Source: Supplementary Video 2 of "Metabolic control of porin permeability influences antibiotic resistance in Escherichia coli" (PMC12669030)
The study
The authors use fluorescent sensors, optogenetics and gene knockouts in single living E. coli to ask how ions in the periplasm, inner membrane voltage and carbon source relate to passage of small molecules through outer membrane porins.

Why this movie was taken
It compares inner membrane voltage over time in wild-type bacteria and in bacteria lacking kch, the gene for a putative voltage-gated potassium channel of the inner membrane. Both express QuasAr2, a genetically encoded voltage reporter (excited at 561 nm) that gets brighter when the membrane depolarizes. Intensity is shown in false colour on a dark blue background. One field: a cell labelled WT on the left and a cell labelled kch (the knockout) on the right. 241 frames; the frame interval and duration are not stated for this movie, and there is no printed clock or scale bar. The medium and mounting (microfluidic channel or agarose pad) are not stated for this movie.

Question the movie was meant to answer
How does the voltage reporter signal behave over time in each cell, and does it differ between the two strains?

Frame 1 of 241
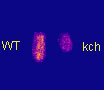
Each of these E. coli cells keeps a voltage across its inner membrane, negative inside, because respiratory complexes and ATP synthase running in reverse can pump protons out into the periplasm. That voltage helps drive ATP synthesis and transport, and ion channels can shift it quickly because so small a cell needs few charges to change its potential. Kch is a putative voltage-gated potassium channel: if it opens on depolarization, potassium leaving the cytoplasm would pull the membrane back toward negative. Such fluxes would also change ions in the periplasm, which the study relates to passage through outer membrane porins. QuasAr2, a rhodopsin-based protein in the inner membrane, reports the voltage by brightening on depolarization, so deleting kch tests whether the channel shapes voltage changes over time.

At the start, both cells carry detectable reporter along their whole length, and the longer wild-type cell is clearly brighter than the shorter, dimmer knockout. This could mean that the wild type is more depolarized, but one cell may simply have made more QuasAr2, and the difference in length probably reflects cell-cycle stage. The grain within each cell is probably mostly photon noise, not local voltage differences. One frame cannot separate these readings; each cell's change from its own baseline will be more telling.

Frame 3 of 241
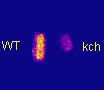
The wild-type cell is probably depolarizing: its QuasAr2 signal climbs across both frame steps, mostly in the first, while the knockout stays dim and if anything fades slightly. The opposite trends argue against a shared change in illumination, and extra QuasAr2 synthesis is unlikely to explain so abrupt a rise unless frames are far apart. A focus change affecting one cell more than the other remains possible.

The rise involves nearly the whole wild-type cell, as expected if its inner membrane acts as one electrical compartment: charge spreads along a few micrometres almost instantly. Positive charge entering the cytoplasm, or slower proton pumping, could produce it. Potassium leaving through Kch would normally do the opposite, so Kch's simplest role would be in a later recovery, not this rise. The knockout's slight dimming is close to its flicker and could be bleaching or mild hyperpolarization. Whether the wild-type signal falls again will distinguish a transient from a sustained shift.

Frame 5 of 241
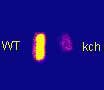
The wild-type cell is depolarizing further and steeply: its QuasAr2 signal jumps in the first frame step until most of the cell reaches the top of the display range, and by the second nearly the whole body is there. From here the display hides any further rise in the cell body, although the still-readable rim brightens a little more. The cell's outline barely changes, which weakens the focus explanation, and a whole-cell surge still fits one shared membrane voltage.

The knockout brightens slightly and then falls back, within its flicker, so it shows no matching depolarization. One quiet cell cannot show that losing kch is the cause. My earlier assumption that Kch would only oppose the rise was too narrow: if the resting voltage is more negative than potassium's equilibrium potential, as is possible in E. coli in potassium-rich medium, opening Kch would let potassium in and depolarize the cell.

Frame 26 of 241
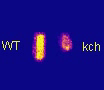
The knockout now probably depolarizes in a short burst of separate spikes. Its QuasAr2 signal stays low for most of the interval, then flashes three times: once for a single frame, again a few frames later with a decay over the next frame or two, and a third time, highest of all, at the end. Between flashes it falls back to or near its baseline. Body, pole and the dim flank all brighten roughly two- to threefold, as one shared inner-membrane voltage predicts; the pole is brightest because it probably holds more reporter. Kch is therefore not needed for such an event if the rise is electrical, which weakens my idea that potassium entering through Kch causes the depolarization. Another cation leak or a lapse in proton pumping could do it in either strain.

The wild-type cell behaves differently: it holds its peak for several frames, then dims to a still-high level, with one small rebound on the way. That fits partial repolarization by renewed proton pumping or potassium efflux, perhaps through Kch, though bleaching could add to the loss. The wild type does not brighten with each knockout flash, so a lamp change is unlikely and each cell probably follows its own membrane state.

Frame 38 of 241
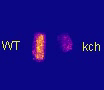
The knockout repolarizes abruptly if its last flash was electrical: its QuasAr2 signal loses most of that rise within a single frame, then stays low. As with its earlier flashes, a cell without Kch can both depolarize and recover, so Kch is not required for the return. Proton pumping, closure of whatever leak opened, or another potassium pathway could restore the voltage in so small a cell.

The wild-type cell stays depolarized far longer. Its signal dips slightly, recovers for a few frames to its earlier high level, with much of the body back at the display limit, and then falls unevenly along the whole body, though it remains well above the knockout. That brief recovery argues against bleaching alone, because bleached reporter would not rebrighten so readily; partial repolarization fits better, although display saturation may hide when the decline began. In this pair, the wild-type event lasts tens of frames and the knockout's only one or two, but one cell per strain cannot tie that to Kch.

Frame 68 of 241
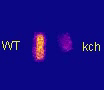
The wild-type cell probably depolarizes again, more briefly than before: its QuasAr2 signal first wavers and eases lower, then jumps along the whole body within one frame step, holds for about five frames with part of the body at the display limit, and falls back mostly in one step. It then settles slightly lower still, and brightens modestly in the last frame, too little and too briefly to call another event.

Rebrightening shows that bleaching alone cannot explain the earlier decline. The rim brightens in step with the core and the neighbour stays quiet, which argues against refocusing or a lamp fluctuation.

Repeated excursions with steep edges suggest a membrane that switches between states rather than one running down. Probably a cation leak opens or proton pumping falters, and pumping or potassium efflux, perhaps through Kch, then restores the voltage. Earlier voltage-reporter work also found spontaneous electrical transients in single E. coli (cited in PMC11928028).

The knockout stays low, changing only within its flicker, so its earlier burst of flashes has not recurred. A quiet spell of this length could be chance.

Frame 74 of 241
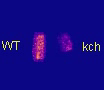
The wild-type cell is probably repolarizing further: its QuasAr2 signal loses the partial brightening of my last note, mostly in the first frame step, then fluctuates with a small additional decline. A drop concentrated in one step is too uneven for simple bleaching, though bleaching may contribute to the slower loss. If it is electrical, net outward positive current has briefly exceeded the leak, through proton pumping, potassium efflux or closure of the leak itself; these frames cannot tell which.

The wild-type signal still exceeds the knockout's, but that need not mean its membrane remains more depolarized, because the two cells may carry different amounts of reporter. The patch left brighter near one wild-type pole is more likely uneven reporter or noise than a local voltage, given how quickly charge spreads. The knockout stays low within its flicker, so it shows no new transient and no matching drop, which argues against a shared lamp change.

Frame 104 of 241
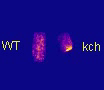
The wild-type membrane probably goes through another, weaker depolarization and recovery. Its QuasAr2 signal eases down, climbs along the whole body with most of the rise in one frame step, holds a plateau of about nine frames below the display limit, then drops within two frames to about the lowest level since the first surge and stays near there. Successive events now peak lower, perhaps because the leak is smaller or pumping counters it sooner, though bleaching would also shrink the peaks.

As that plateau ends, the knockout's pole flashes for two frames, and it flashes again for one frame at the end. This is not a repeat of its earlier events, because the rest of the cell stays at baseline, and a shared voltage should brighten pole and body in proportion. The flash is brightest at the very edge of the pole, stops there abruptly and fades inward over a short distance. Light spilling from a source just beyond the cell's displayed outline, such as a neighbouring bacterium cropped from view, would look like that; a polar reporter cluster is the other main candidate. Either way, these flashes are poor evidence for depolarization without Kch.

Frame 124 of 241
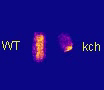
The wild-type cell probably depolarizes again after a quiet spell. Its QuasAr2 signal stays near its lowest level, apart from a faint patch near one pole, then roughly doubles its quiet level along the whole body in the last frame. Rebound from so low a level shows that much functional reporter survives, so bleaching cannot account for the quiet spell. Core and the rim facing the knockout brighten in about the same proportion and the outline does not sharpen, as expected of a change in reporter brightness and not of focus. A leak opening or a lapse in proton pumping could produce the jump.

The knockout's pole drops back, then flashes three more times, the middle flash weaker, each for a single frame. Its body barely changes, so whole-cell depolarization fits poorly, and the flash keeps the same shape and the same sharp outer edge each time. That recurrence fits a fixed source at or just beyond the pole better than a cell rocking at random. The last flash coincides with the wild-type jump, but the knockout's earlier ones had no wild-type rise beside them.

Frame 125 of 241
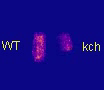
The wild-type cell probably repolarizes within a single frame: its QuasAr2 signal drops along the whole body, undoing nearly all of the last jump, and the rim dims in proportion, while faint patches remain near both poles. The depolarization therefore lasted only about one frame, much shorter than this cell's earlier plateaus. Closure of a leak, or outward current from proton pumping or potassium efflux, could reset so small a membrane quickly.

The knockout's pole dims in the same step, so the two cells have now risen and fallen together once. This is probably coincidence, because the pole had already flashed several times while the wild type was quiet. A focus shift is unlikely, since the wild-type outline stays equally sharp, and a lamp change would have dimmed the knockout's body too. The event says little about Kch, but it shows that a one-frame whole-cell event is not peculiar to the cell lacking it.

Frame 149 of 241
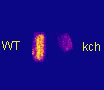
The wild-type cell probably begins another depolarization. Its QuasAr2 signal rises slightly, sinks back to about its lowest level and stays there, then roughly doubles along the whole body in the last frame, still below the display limit. A leak opening or a lapse in proton pumping could drive it. The size of the jump counters my idea that events are steadily weakening. The knockout is dim during it, so a shared lamp or focus change does not explain it.

The knockout's own flashes come earlier, while the wild type is quiet: two bouts at the usual pole, then two separate one-frame flashes along the flank away from the wild type, with the cell dim or nearly so in between. The body barely changes, so these are not one shared membrane voltage. Like the pole flash, the flank flash is brightest at the cell's sharp outer edge and fades inward, which fits light from a neighbour beyond the displayed outline, or clustered reporter at that edge.

A spot on the wild-type flank away from the knockout also brightens early in the interval and persists without following the body. It too is strongest at the outermost edge, so it probably reports something other than this cell's voltage.

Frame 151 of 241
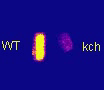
The wild-type cell is still depolarizing, so the level it had just reached was only part of the way up. Its QuasAr2 signal jumps again in the first frame step, taking most of the body to the display limit, and it holds there in the second. The rim facing the knockout doubles in the first step and then holds too. A rise in rim and body together fits brighter reporter better than sharper focus, which would tend to dim the rim. The whole climb from the quiet level has taken about two frame steps. Inward positive current probably still matches or exceeds proton pumping and any potassium efflux, though saturation hides whether the voltage in the body is level or still moving. Reaching the limit this late also shows that bleaching has left plenty of working reporter.

The flank spot changes much less than the body, so it still looks mostly independent of this cell's voltage. The knockout stays dim, with only slight flicker along its flank and pole, which argues against a lamp change or a shared trigger. It does not show whether Kch drives the wild-type surge.

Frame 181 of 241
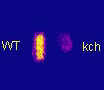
The wild-type cell holds its strong depolarization for about ten frames and then probably repolarizes partway, in an uneven fashion. Its QuasAr2 signal stays at the display limit, falls along the whole body within about five frames, climbs most of the way back, drops sharply in one frame, rebounds within two, then falls again to a level still well above the earlier quiet spell. The repeated rebounds argue against bleaching as the main cause, and rim and body dim together, which fits a change in reporter brightness better than lost focus. Proton pumping or potassium efflux, perhaps through Kch, may be nearly balanced against a persistent cation leak, so that small changes in either move the voltage.

The flank spot fades as the body leaves the display limit, so some of its light may come from this cell after all; yet it had brightened while the body was dim, so a separate source remains likely.

The knockout shows no sustained whole-cell event here. Its flank away from the wild type flashes twice, each time for a frame or two, while the wild type is at its limit; the body stays at baseline, so these match the earlier edge flashes and not a depolarization. Its weaker signal could hide small voltage changes.

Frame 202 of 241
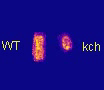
The knockout probably depolarizes again, twice, as one-frame spikes: its QuasAr2 signal stays dim for most of the interval, flashes over the whole cell, returns nearly to baseline for three frames, and flashes again at the end. Body, pole and the dim flank facing the wild type all brighten about two- to threefold, which fits one shared membrane voltage much better than the earlier edge flashes did. These resemble its first burst of spikes, so a cell without Kch probably can still have whole-cell events, though very short ones. A momentary refocusing is possible, but the wild-type outline facing the knockout does not sharpen with either flash.

The wild-type cell probably drifts toward repolarization, its signal easing down, rebounding for several frames, then slipping to a moderate level. During the rebound the flank away from the knockout nearly doubles in one frame and stays bright, while the opposite edge neither moves nor brightens. A shared voltage or a sideways shift of the cell would not do that. The extra light is strongest toward the outer edge, so it may come from a neighbour or reporter there, and it makes the rebound in the body weaker evidence for depolarization.

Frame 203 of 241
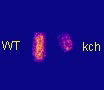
The knockout's apparent depolarization collapses within one frame. Its QuasAr2 signal falls over the whole cell to less than half again above its baseline, with body, pole and both flanks left raised by about the same factor. That even loss fits one membrane voltage returning toward rest, and a lapse in proton pumping that ends, or a leak that closes, could repolarize so small a membrane this fast without Kch. The spike before this one also decayed within a frame, so brevity looks typical of this cell.

The wild-type cell dims in the same step. Its body falls modestly, while the bright flank away from the knockout loses about a third of its signal and the opposite edge stays put. A stage shift would have moved both edges, and the knockout's earlier spike came and went while that flank stayed bright, so the paired fall is probably coincidence. Some wild-type repolarization may account for the dimming along its core, but the flank's loss seems to be a separate source fading.

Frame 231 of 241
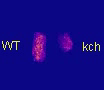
The wild-type cell probably has one more brief, modest depolarization and then repolarizes below where it began. Its QuasAr2 signal wavers at a moderate level and eases down, peaks along the whole body for about two frames, still clearly short of the display limit, and falls back within two more. It then holds a lower level, dips, rebounds for one frame, and slides to near its quiet level by the end. The rebounds cannot come from bleaching alone. A cation leak that opens and then closes, or a lapse in proton pumping that recovers, would fit; potassium efflux, perhaps through Kch, could help the return. By the end the core's outer border looks blurred, mainly because the flank away from the knockout dims less than the core; the opposite edge is unchanged, so defocus is not needed.

The knockout has another whole-cell flash near the middle of the interval: for one frame its body, pole and both flanks brighten about twofold or more, which again fits a shared voltage and a brief depolarization without Kch. In the next frame only the flank away from the wild type is still strongly lit, and that flank flickers and flashes again later while the body stays dim, as in the earlier edge flashes.

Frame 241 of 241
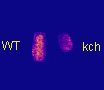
The wild-type membrane probably drifts back toward depolarization, but only partway. Its QuasAr2 signal climbs modestly along the body over about five frames, then wavers at a level well below its earlier surges. The change is small enough that flicker may account for part of it. The flank spot returns at the end without a matching jump in the body, so it probably does not simply share the cell's potential.

The knockout flashes twice along the flank away from the wild type, each flash fading within a frame or two while most of its body stays dim. The wild type does not flash in step, which argues against a lamp or shared focus change; light from beyond the displayed outline, or clustered reporter at that edge, remains likelier than one shared voltage.

Over the movie, the wild type shows whole-cell excursions that often last from several to tens of frames. The knockout shows a few whole-cell spikes of about one frame, in two groups, and many flashes confined to one pole or flank that may not report its voltage at all. The spikes suggest that Kch is not needed to depolarize; the contrast in duration is compatible with Kch helping to sustain or shape depolarization. This single pair, with unequal reporter signal, cannot establish it.

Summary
E. coli keeps its inner membrane negative inside by pumping protons outward; leaks and ion channels move that voltage, and QuasAr2 brightens when it depolarizes. The wild-type cell probably depolarized along its whole length over frames 1 to 5, reaching the display limit, then partly recovered by frame 38. A surge of about five frames followed at frames 45 to 49 and a weaker plateau at frames 89 to 97. After a quiet spell, its signal jumped for one frame at 124. A strong, sustained surge began at frame 149, reached the display limit over frames 150 to 162 and then declined unevenly. A modest peak came at frame 217, and the signal ended near its starting level. The knockout stayed mostly dim. It had six brief whole-cell spikes, at frames 17, 23, 26, 198, 202 and 213, each peaking for about one frame. Between frames 97 and 139 only one pole flashed, and from frame 141 one flank flashed repeatedly. Ion fluxes were not measured, so the currents responsible remain inferred.

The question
The movie answers this partly. The reporter signal fluctuates in both cells, and their patterns differ mainly in duration: the wild type shows repeated whole-body excursions that often last from several to tens of frames (frames 5, 38, 151 and 181), whereas the knockout's whole-cell rises last one or two frames (26 and 202) and its other flashes are confined to a pole or flank (124 and 160). A total loss of depolarization without Kch therefore cannot be claimed. The pattern is compatible with Kch sustaining or shaping depolarization. In other work, using a different dye and blue-light stress, E. coli lacking kch still hyperpolarized at first but did not show the later repolarization and second peak (PMC11928028), which also suggests a role in shaping voltage changes over time. One cell per strain, unequal starting brightness and display saturation leave the role unproven here, and the unstated frame interval prevents durations from being given in seconds.

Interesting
First, the knockout's pole or flank often brightens without its body, always in the same two places, strongest at a sharp outer edge and fading inward (frames 104, 124, 160 and 239). Voltage should equalize along so short a cell, so I am fairly confident that this is not its own membrane voltage. The background is completely empty, as if each cell had been cut out, so light from neighbours outside the outline may be leaking in; clustered reporter is the alternative. The uncropped field, or a membrane marker imaged alongside QuasAr2, would decide.

Second, wild-type excursions range from one frame to tens of frames, often with steep starts and partial rebounds, while the knockout's stay near one frame. The membrane may switch between states set by a leak and proton pumping, with Kch perhaps prolonging the depolarized one; my confidence is low to moderate. Many cells of each strain, kch complementation, changes in external potassium and partial pump inhibition would test it.

Third, the wild-type flank away from the knockout brightens on its own schedule, as a spot from about frame 129 and along its length from frames 196 to 202, while the opposite edge stays still. That argues against a stage shift or rolling cell and again suggests a neighbour or local reporter; my confidence is moderate. Z-stacks with a membrane dye, and collapsing the voltage with an ionophore, would show whether it responds to this cell's voltage.

